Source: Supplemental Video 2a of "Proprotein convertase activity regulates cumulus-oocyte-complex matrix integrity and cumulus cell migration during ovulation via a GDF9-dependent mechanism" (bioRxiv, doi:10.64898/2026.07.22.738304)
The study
The authors block proprotein convertases (PCSKs, enzymes that cut and activate other proteins) with a pan-inhibitor, PCI, in CD-1 mouse follicles and cumulus-oocyte complexes (COCs), and examine the oocyte, the cumulus cells and their matrix.

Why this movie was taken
It belongs to the test of the egg after maturation. COCs were matured in vitro for 12 h with or without 10 µM PCI, or matured in vivo, then incubated with CD-1 sperm for 6 h, washed, and moved to KSOM medium in an EmbryoScope+ time-lapse incubator. The file has no caption; "2a" may be the in vitro matured control (as in Supplemental Figure 2A), but the group is not confirmed. Transmitted light, no fluorescent marker. The layout is a 4 by 4 grid of numbered wells (1-16), each with its own clock, from 6.7 h to about 119.6 h; the clock's zero is not stated (possibly insemination). No scale bar; frame interval not stated for this movie.

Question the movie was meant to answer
What happens to each egg in culture after exposure to sperm, when, and how does this vary between wells?

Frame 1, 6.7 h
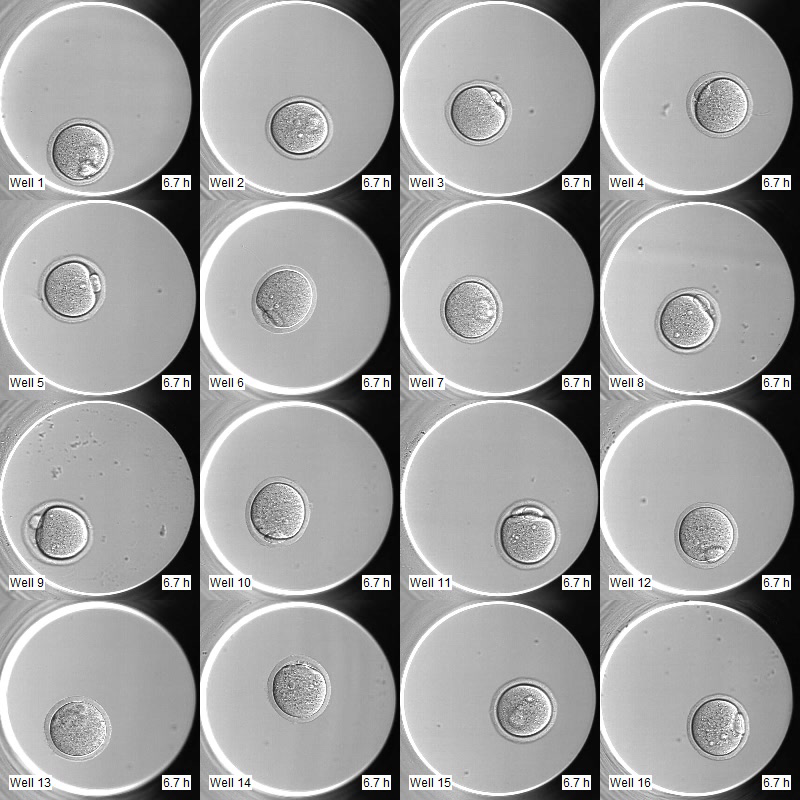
Each well holds one mouse egg, now stripped of cumulus cells and sealed in its zona pellucida, the glycoprotein coat that sperm must penetrate. An ovulated egg waits in metaphase II. A fusing sperm delivers PLCζ, which sets off calcium oscillations. These release cortical granules that modify the zona against further sperm, complete meiosis with a second polar body, and let two pronuclei form. In mouse, first cleavage usually follows at roughly 16-20 h after insemination; the embryonic genome takes over at the two-cell stage, and compaction and a blastocyst come days later. Culture therefore tests how well maturation equipped each egg, because early development runs on maternal stores. The two companion movies are titled PCI and in vivo control, so by elimination these eggs probably matured in vitro without the inhibitor, though this movie carries no title of its own.

At 6.7 h all 16 are single, intact cells with finely granular cytoplasm, and none has cleaved. Several, clearest in wells 3, 5, 8, 9, 11 and 16, have a polar body in the perivitelline space, often over a flattened stretch of egg surface, so at least one meiotic division has finished there. First and second polar bodies cannot be told apart here, and in other wells one may lie out of focus. The small clear inclusions in some eggs are probably vacuoles or vesicles; I cannot identify pronuclei with confidence, so fertilization remains unproven until the eggs cleave, and even then parthenogenetic activation is possible.

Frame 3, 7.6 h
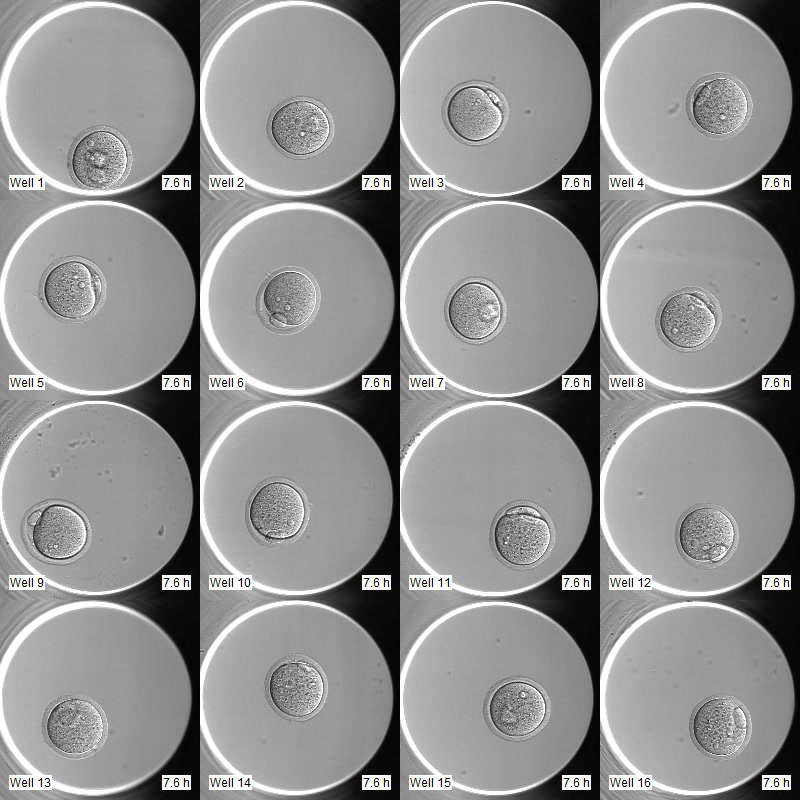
The eggs are still in the one-cell stage. If sperm have activated them, the biology of this hour would be internal: sperm and egg chromatin decondensing, nuclear envelopes enclosing them as pronuclei, and DNA replication yet to come. None of that can be confirmed here: small round inclusions become easier to see in wells 4 and 5, but a slight shift in focus or egg orientation could reveal vesicles just as well as early pronuclei. Steady enlargement and movement toward the centre would favour pronuclei.

The egg in well 6 now shows a distinct rounded polar body in the perivitelline space, where its margin was irregular before; this may be a recently extruded body rounding up, or an existing one turning into view. The well 1 egg has rolled, carrying its textured patch from the edge to the centre. All 16 eggs remain intact, with no cleavage or fragmentation of the egg itself, as expected this early.

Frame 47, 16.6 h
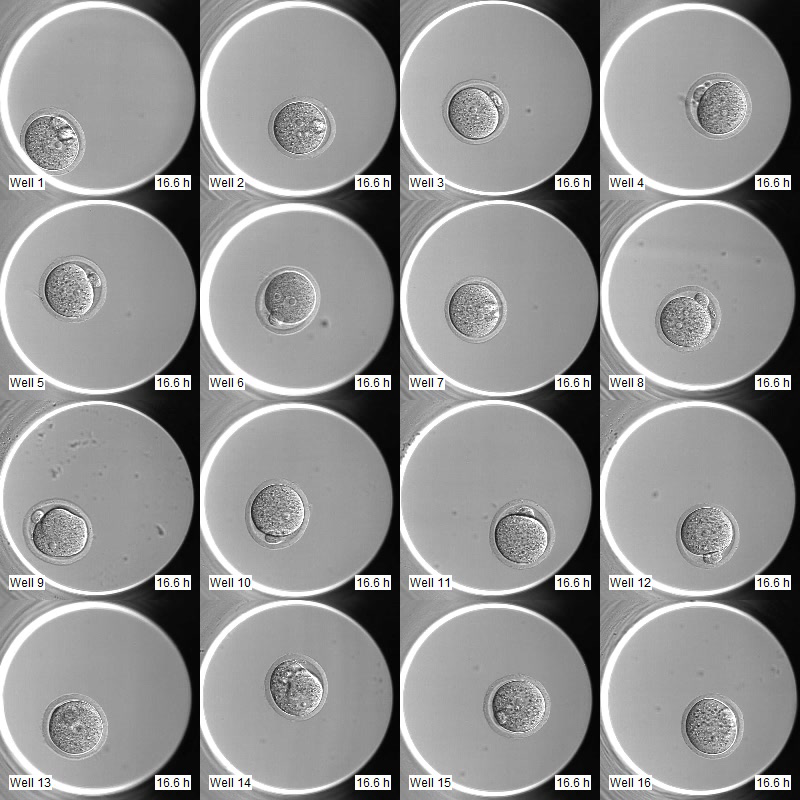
The eggs remain one-cell over these nine hours, and most now look like zygotes assembling and centring their pronuclei. In wells 3, 4, 5, 6, 8, 9, 10 and 12, one or two small round bodies that lay nearer the egg surface at 7-9 h enlarge and move inward by about 15-17 h. Well 6 is the clearest: its larger ring sits in a paler, smooth halo, so the ring is probably the nucleolus precursor body and the halo the pronucleus around it. In mouse pronuclei several small precursor bodies fuse into one large one (PMC6101414). Well 13 shows a similar central pair. Well 2's inclusions hold their positions and barely change, so they are likelier vacuoles. In other mouse zygotes, actin launches pronuclei off the cortex and a microtubule network with dynein carries them to the centre (PMC7864974), while DNA replicates.

Polar bodies are rounding up and separating from the egg surface: the flattened bodies in wells 5 and 8 become distinct by about 11 h, and those in wells 10 and 12 now bulge into the perivitelline space. Well 4 shows several small bodies, perhaps polar-body fragments. The eggs in wells 9 and 14 have less regular outlines, whose cause is unclear.

The well 1 egg travels and rolls around its well while its neighbours stay put, probably pushed by motile sperm bound to its zona, though none are resolved. That would show binding, not fertilization.

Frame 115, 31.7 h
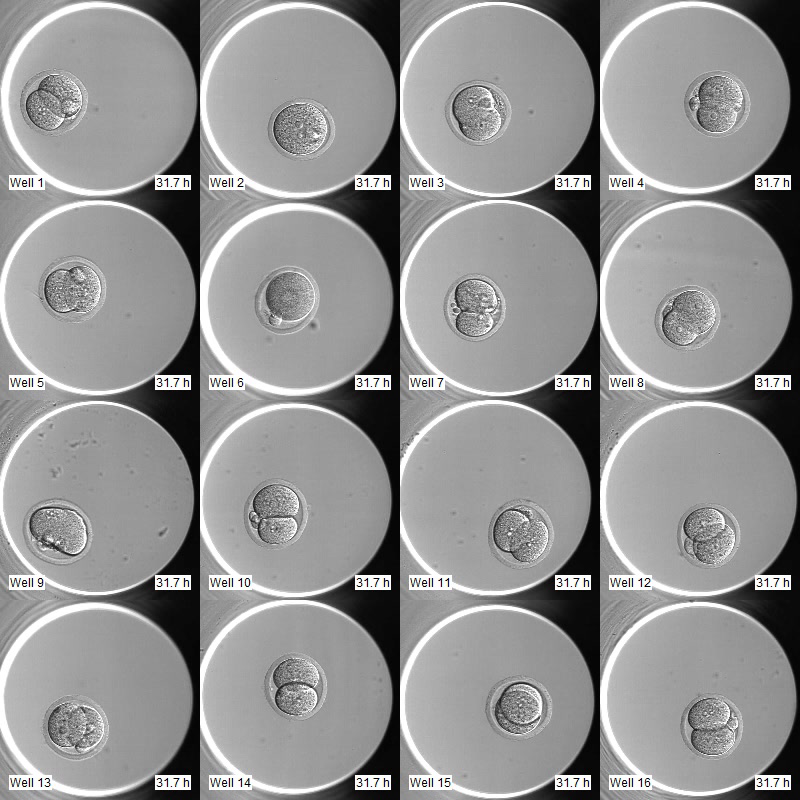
Most embryos complete first cleavage: once the pronuclear envelopes break down, a mitotic spindle should separate the chromosomes, and an actomyosin ring divides the maternal cytoplasm without growth. Wells 11 and 16 furrow first, at about 18 h, wells 1 and 15 follow by about 19.3 h, wells 5, 12 and 14 by 19.7 h, 8 and 10 by 20.3 h, 4 by 21.4 h, 3 by 22.6 h, 13 by about 24 h and 7 by about 25 h. Thirteen of 16 have divided, supporting activation, though not proving sperm entry. Well 7 first breaks into irregular pieces, then settles into two cells with small fragments; well 13 also divides irregularly.

None clearly divides again by 31.7 h, fitting the long mouse two-cell stage, when the embryonic genome takes over from maternal stores.

Wells 2, 6 and 9 fail to cleave, apparently in different ways. Well 6's pronuclear rings vanish between 20.7 and 20.9 h, just as its siblings divide, so envelope breakdown is likelier than a focus shift: it probably entered mitosis without cytokinesis. Well 9's pronucleus-like body fades as its lumpy outline rounds up by about 19 h, which also fits mitotic entry. At about 29.7-30.2 h it turns two-lobed with a dark band across the middle, then stays indented, an abortive furrow or a cortical contraction. Well 2 keeps its static inclusions and may never have activated.

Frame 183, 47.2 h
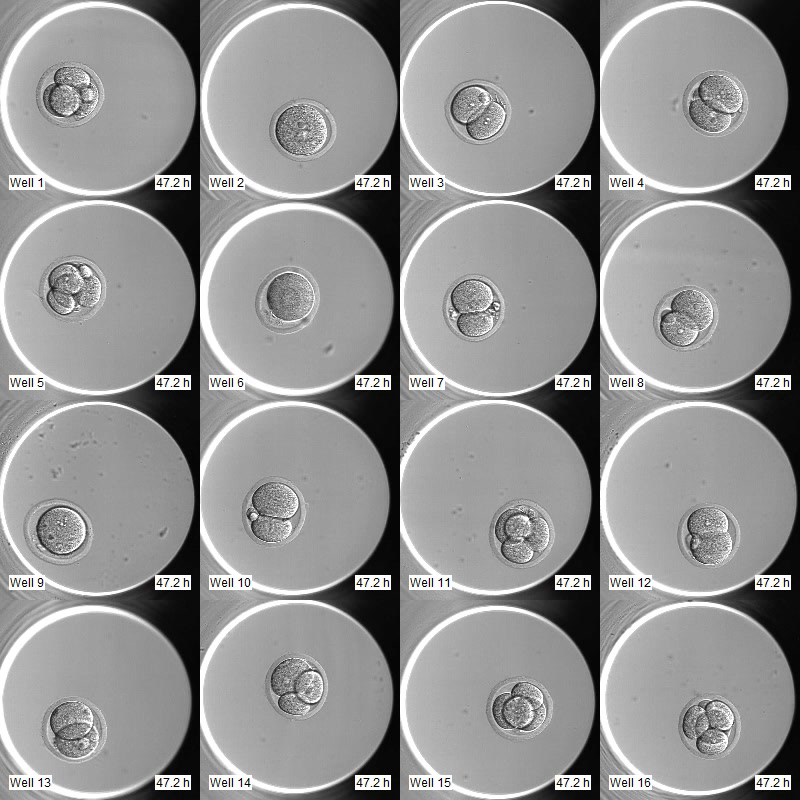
The faster embryos enter second cleavage, ending a two-cell stage of roughly 20-26 h in which mouse embryos normally activate their own genome. Well 11 divides first, by about 41 h, then wells 15, 16 and 5 between about 42 and 44 h, and wells 1 and 14 by 47.2 h. Well 14 holds one large and two smaller blastomeres, so its sisters divide asynchronously. The total cytoplasm does not visibly grow.

Wells 3, 4, 7, 8, 10, 12 and 13 remain two-cell. Early first cleavage does not guarantee early second cleavage: well 12 first divided alongside wells 5 and 14 and now lags behind both. Delayed genome activation or a DNA-damage checkpoint could hold these embryos, but slow is not yet arrested.

Well 9 rounds up again by about 35 h, so its two-lobed shape was transient and it is still an intact single cell; an abortive furrow or a passing cortical contraction fits better than degeneration. Wells 2 and 6 remain undivided, and well 6's polar body loses its outline by 47.2 h, probably breaking down.

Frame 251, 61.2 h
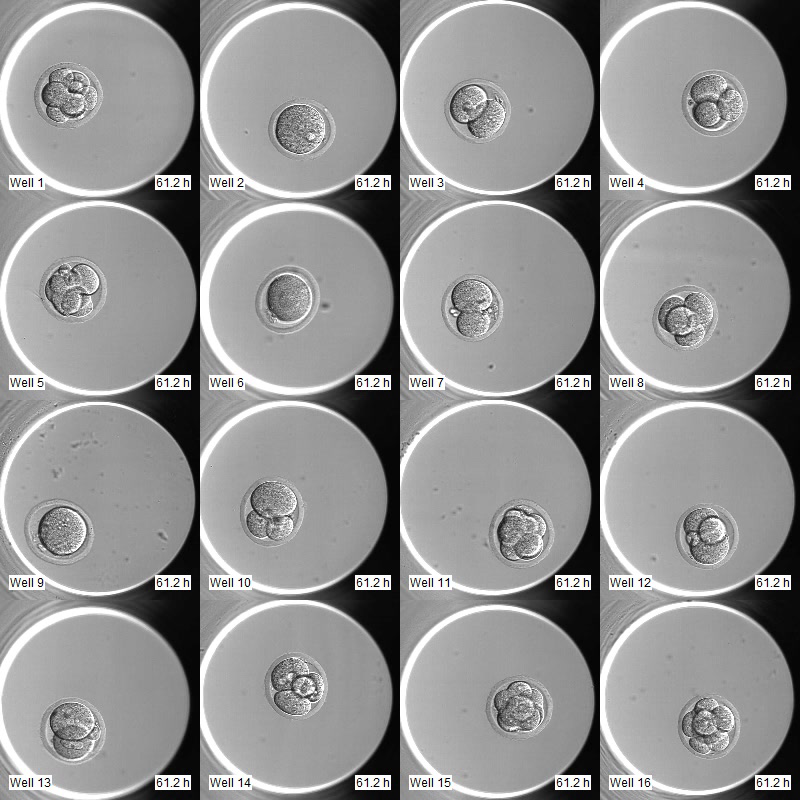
The embryos now spread across successive cleavage stages, with the same maternal cytoplasm partitioned into ever smaller cells. The leaders begin third cleavage: well 11 starts at about 54 h and reaches roughly eight cells by 56.4 h, well 15 follows by about 58.3 h, well 1 by 58.9 h and well 16 by 59.6 h, though overlap prevents exact counts. Their four-cell stage lasts about half a day or more, shorter than the two-cell stage, as expected once the embryonic genome is active. Softer cell boundaries in wells 11 and 15 could foreshadow E-cadherin-driven compaction, but overlap may explain them.

The slower embryos divide one sister at a time. Well 4's sisters cleave at about 48.2 and 50.9 h, well 8's at about 54.6 and 57.7 h, so these were delayed, not arrested. In wells 10 and 12 only one sister divides, by about 51.3 and 56.5 h, leaving the other undivided beside smaller daughters. Wells 3, 7 and 13 remain two-cell, increasingly suggesting a block around genome activation. Well 3's cells are not inert: a clear round body bulges first on one side of a sister, then the other, probably a migrating bleb or vacuole.

Wells 2, 6 and 9 stay undivided. In well 2, the central inclusions give way by about 54 h to one clear vesicle that drifts toward the cortex, probably a vacuole.

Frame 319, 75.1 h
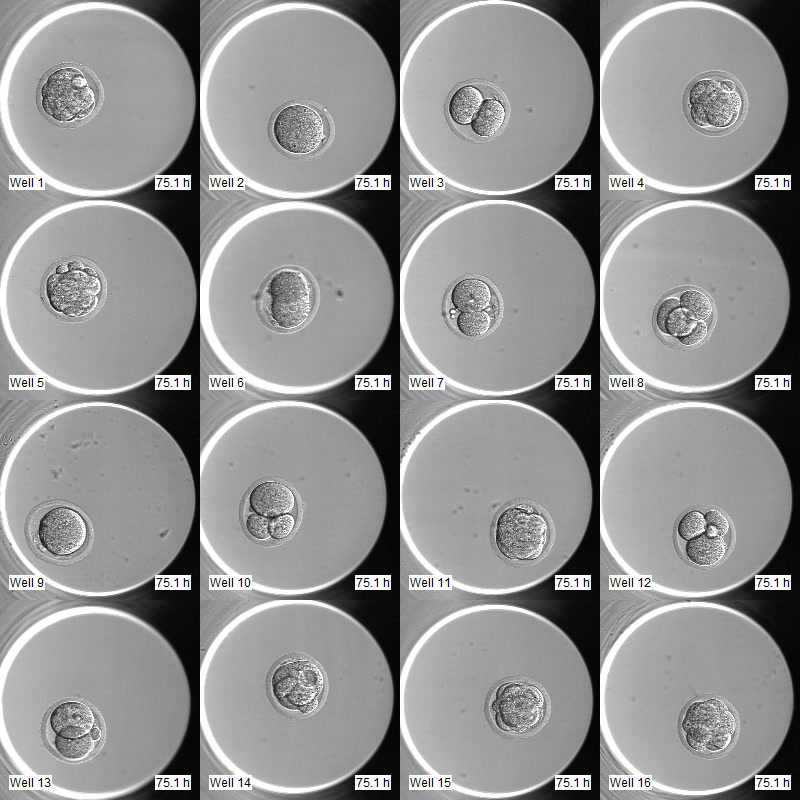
The faster embryos change from loose blastomeres into compacted morulae. E-cadherin contacts and actomyosin tension at the outer surface probably flatten the cells together, hiding their boundaries. Wells 11 and 15 smooth by about 63-66 h, supporting the earlier hint, and wells 1 and 16 follow by 66-68 h; well 5 compacts later and less fully, by about 71 h, with small cells left outside. Well 4 reaches roughly eight cells by 68 h and compacts by about 70 h, so its delayed second cleavage did not prevent it catching up. Well 14 compacts less evenly around a large clear vesicle. Bulges later reappear in well 16, probably cells rounding for division or loosening their contacts; small bodies outside the mass in wells 1 and 5 may be excluded cells or fragments.

Wells 8, 10 and 12 stall at about three or four cells, and wells 3, 7 and 13 at two. Well 6 indents by 70 h and becomes waisted, through late cleavage or contraction; from about 72 h a ring-like body is visible again in one lobe, possibly a re-formed nucleus, although a vacuole would look similar. Well 2's vesicle reaches the egg surface by about 66 h and is gone by 68 h, leaving only the small remnant already outside the membrane, so it behaves like a vacuole emptying rather than a nucleus. Well 9 stays undivided.

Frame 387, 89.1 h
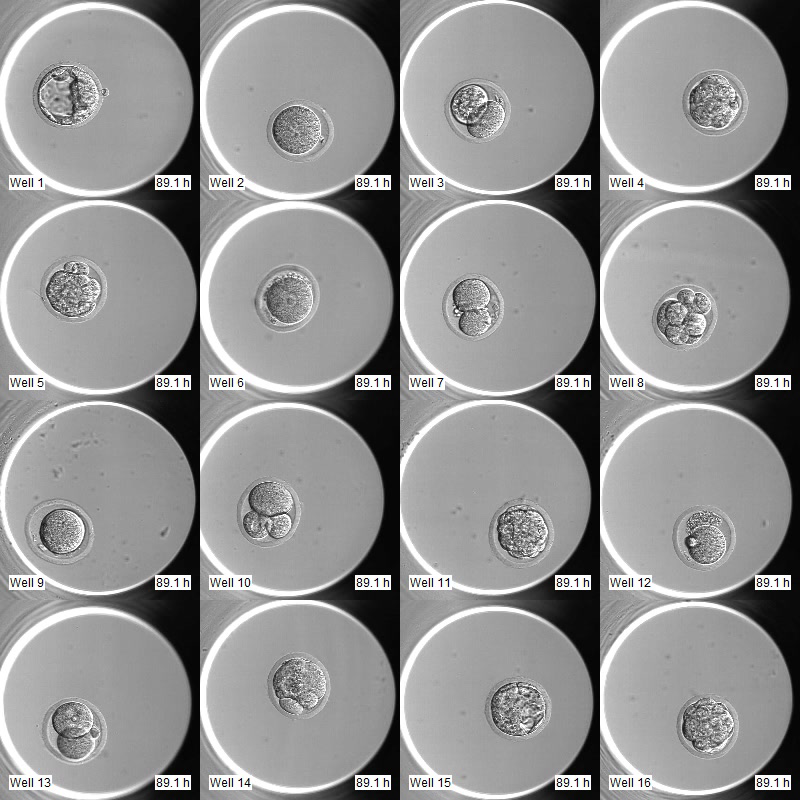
The most advanced embryos move from compaction to cavitation. In well 1, a clear blastocoel appears by about 83 h and fills much of the embryo by 87 h, displacing the denser cells, probably including the inner cell mass, to one side. From other mouse work, outer trophectoderm cells pump sodium inward through Na⁺/K⁺-ATPase, water follows, and tight junctions hold the fluid. At about 87.7 h a round body pushes out through well 1's zona beside the dense cells, swells until 88.5 h, and shrinks at 89.1 h as the embryo draws in from its zona; its size follows the embryo's expansion, so a bleb or cell squeezed through a small gap is likely. Well 11 opens a cavity by 85.6 h and loses it between about 87.2 and 89 h, probably a collapse as junctions leak or the wall contracts. Clear spaces in well 15 suggest early cavitation. Wells 4, 5, 14 and 16 remain morulae, with cells left outside the mass in 5 and 14.

Well 8 resumes cleavage by about 82 h, reaching roughly seven or eight uncompacted cells, so my "stall" was only a delay. Well 6 rounds up again, so its waist was not completed cleavage, and keeps its ring-like body. In well 12, both daughters of the divided sister turn granular from 76.5 h and burst by 79.4 h, leaving debris beside the surviving undivided sister. One cell in well 3 also turns coarsely granular, probably degenerating. Wells 2, 7, 9, 10 and 13 do not advance.

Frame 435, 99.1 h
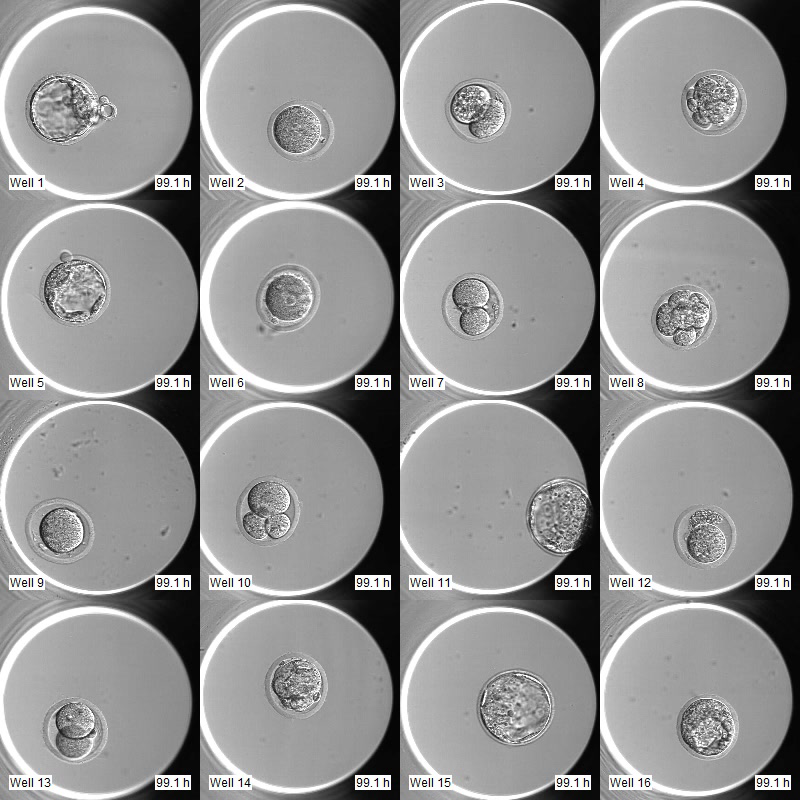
The advanced embryos now expand as blastocysts. Their trophectoderm probably keeps importing ions and water faster than junctions leak, so the blastocoel grows and stretches both epithelium and zona. Well 11 begins refilling by about 90.3 h, so its collapse was transient; by 94-96 h a large cavity faces a dense cell cap, probably the inner cell mass. Well 15 behaves alike: its cavity briefly closes near 91.6 h and reopens by 92.8 h. Wells 1 and 15 enlarge, and the zona thins around all three. This growth is mainly fluid, unlike cleavage. Well 11 shifts to its well wall by about 96.6 h.

The body outside well 1's zona is joined by others from about 92 h, and they swell beside the dense cells. In well 5, the small cells left outside the mass are pressed flat against the zona as the cavity expands, and at 97.6 h a round body appears outside the zona directly above them. That favours excluded cells, or their blebs, being squeezed through a gap by internal pressure; trophectoderm herniation, an early step in hatching, remains possible in well 1.

Well 5 cavitates by about 94-96 h and well 16 by 99.1 h. A ring-like space in well 14 near 91-92 h does not persist as an obvious blastocoel. Well 4 remains a morula with excluded cells, while well 8's cells press closer, perhaps compacting late. Wells 2, 3, 6, 7, 9, 10, 12 and 13 do not advance.

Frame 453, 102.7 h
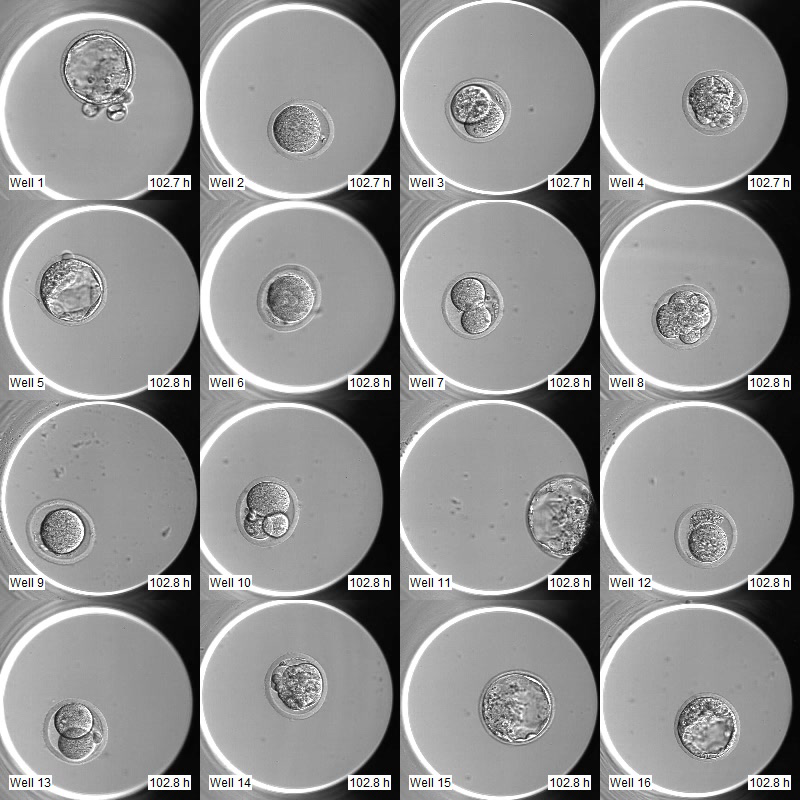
The later blastocysts now organise around a single cavity, as fluid transport by the trophectoderm probably outpaces leakage. In well 5 the blastocoel becomes one clear space facing a dense cell cap, probably the inner cell mass, and well 16 likewise clears a broad cavity beside a cell-rich crescent. Well 5's growth is not smooth: after slow expansion it drops about 5% in diameter near 101.8 h and starts refilling, a small version of the collapses seen in wells 11 and 15. Both lag hours behind wells 1, 11 and 15, which stay expanded.

Well 1's blastocyst rolls between about 99.7 and 100.3 h, and its outer bodies then appear as two clusters on the zona. Rotation probably reveals some of them, so I cannot call this advancing hatching; the embryo's main mass remains enclosed. Well 5's outer body persists without growing.

Well 8's cells flatten further against one another, supporting late compaction, though lobes remain. Wells 4 and 14 show no stable cavity, perhaps because excluded cells leave fewer to build a sealed epithelium. One small cell in well 10 becomes irregular, possibly fragmenting. Well 6 still contains the ring-like body seen since about 72 h, either a vacuole or a nucleus, without dividing. The other blocked eggs and embryos do not advance.

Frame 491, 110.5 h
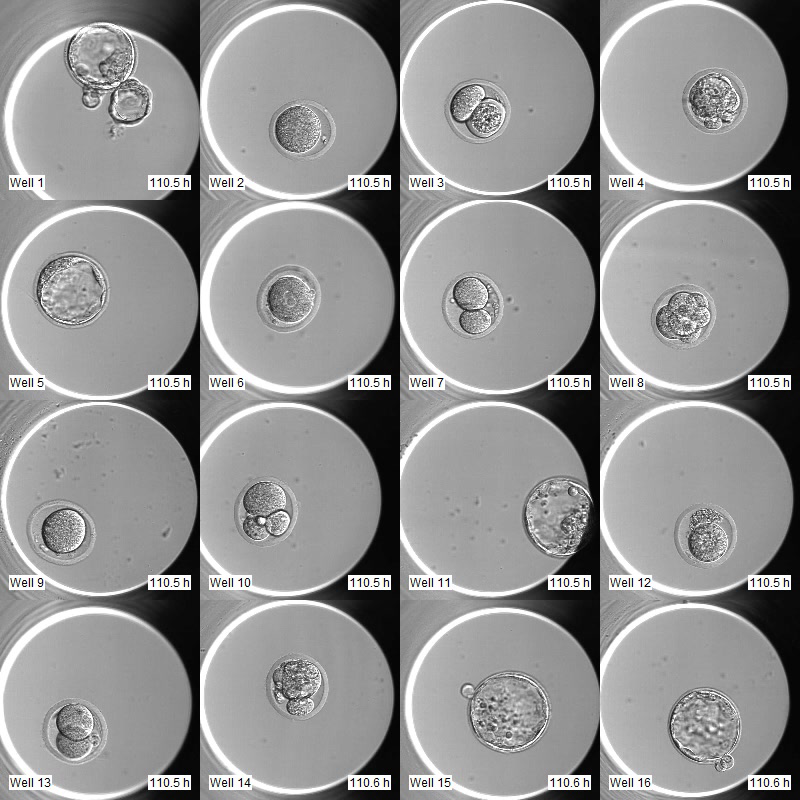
Well 1's blastocyst now appears to be hatching, as blastocoel pressure probably forces trophectoderm through a narrow zona breach. From about 104 h one outer body grows steadily into a fluid-filled, thick-walled sac, while the main embryo keeps its cavity and dense cell clump, probably the inner cell mass. That growth favours herniation over simple excluded cells, strengthening the reading I left open. A neighbouring outer cell pales, turns granular by 106.6 h and crumbles, consistent with lysis.

Well 16 expands quickly, and small bodies lie outside its thinned zona by about 104.8 h; well 15 enlarges and shows one by 108.2 h. These may be early herniations or extruded cells. Well 5's blastocoel also enlarges, flattening its cell cap into a crescent, but its outer body is no longer visible. The swelling is saw-toothed: well 5 suddenly loses about 5% of its diameter near 108 h and well 16 about 7% near 108.9 h, and each then refills, as if slow pumping alternates with brief leaks or contractions. Well 16's compact cell crescent also loosens after about 107 h, through spreading or a turn of the embryo.

Well 14's cells separate into lobes, and well 8's stay distinct, weakening my late-compaction reading. Well 4 remains without a stable cavity, and the arrested wells do not advance, though well 3's two cells begin turning within the zona from about 104 h.

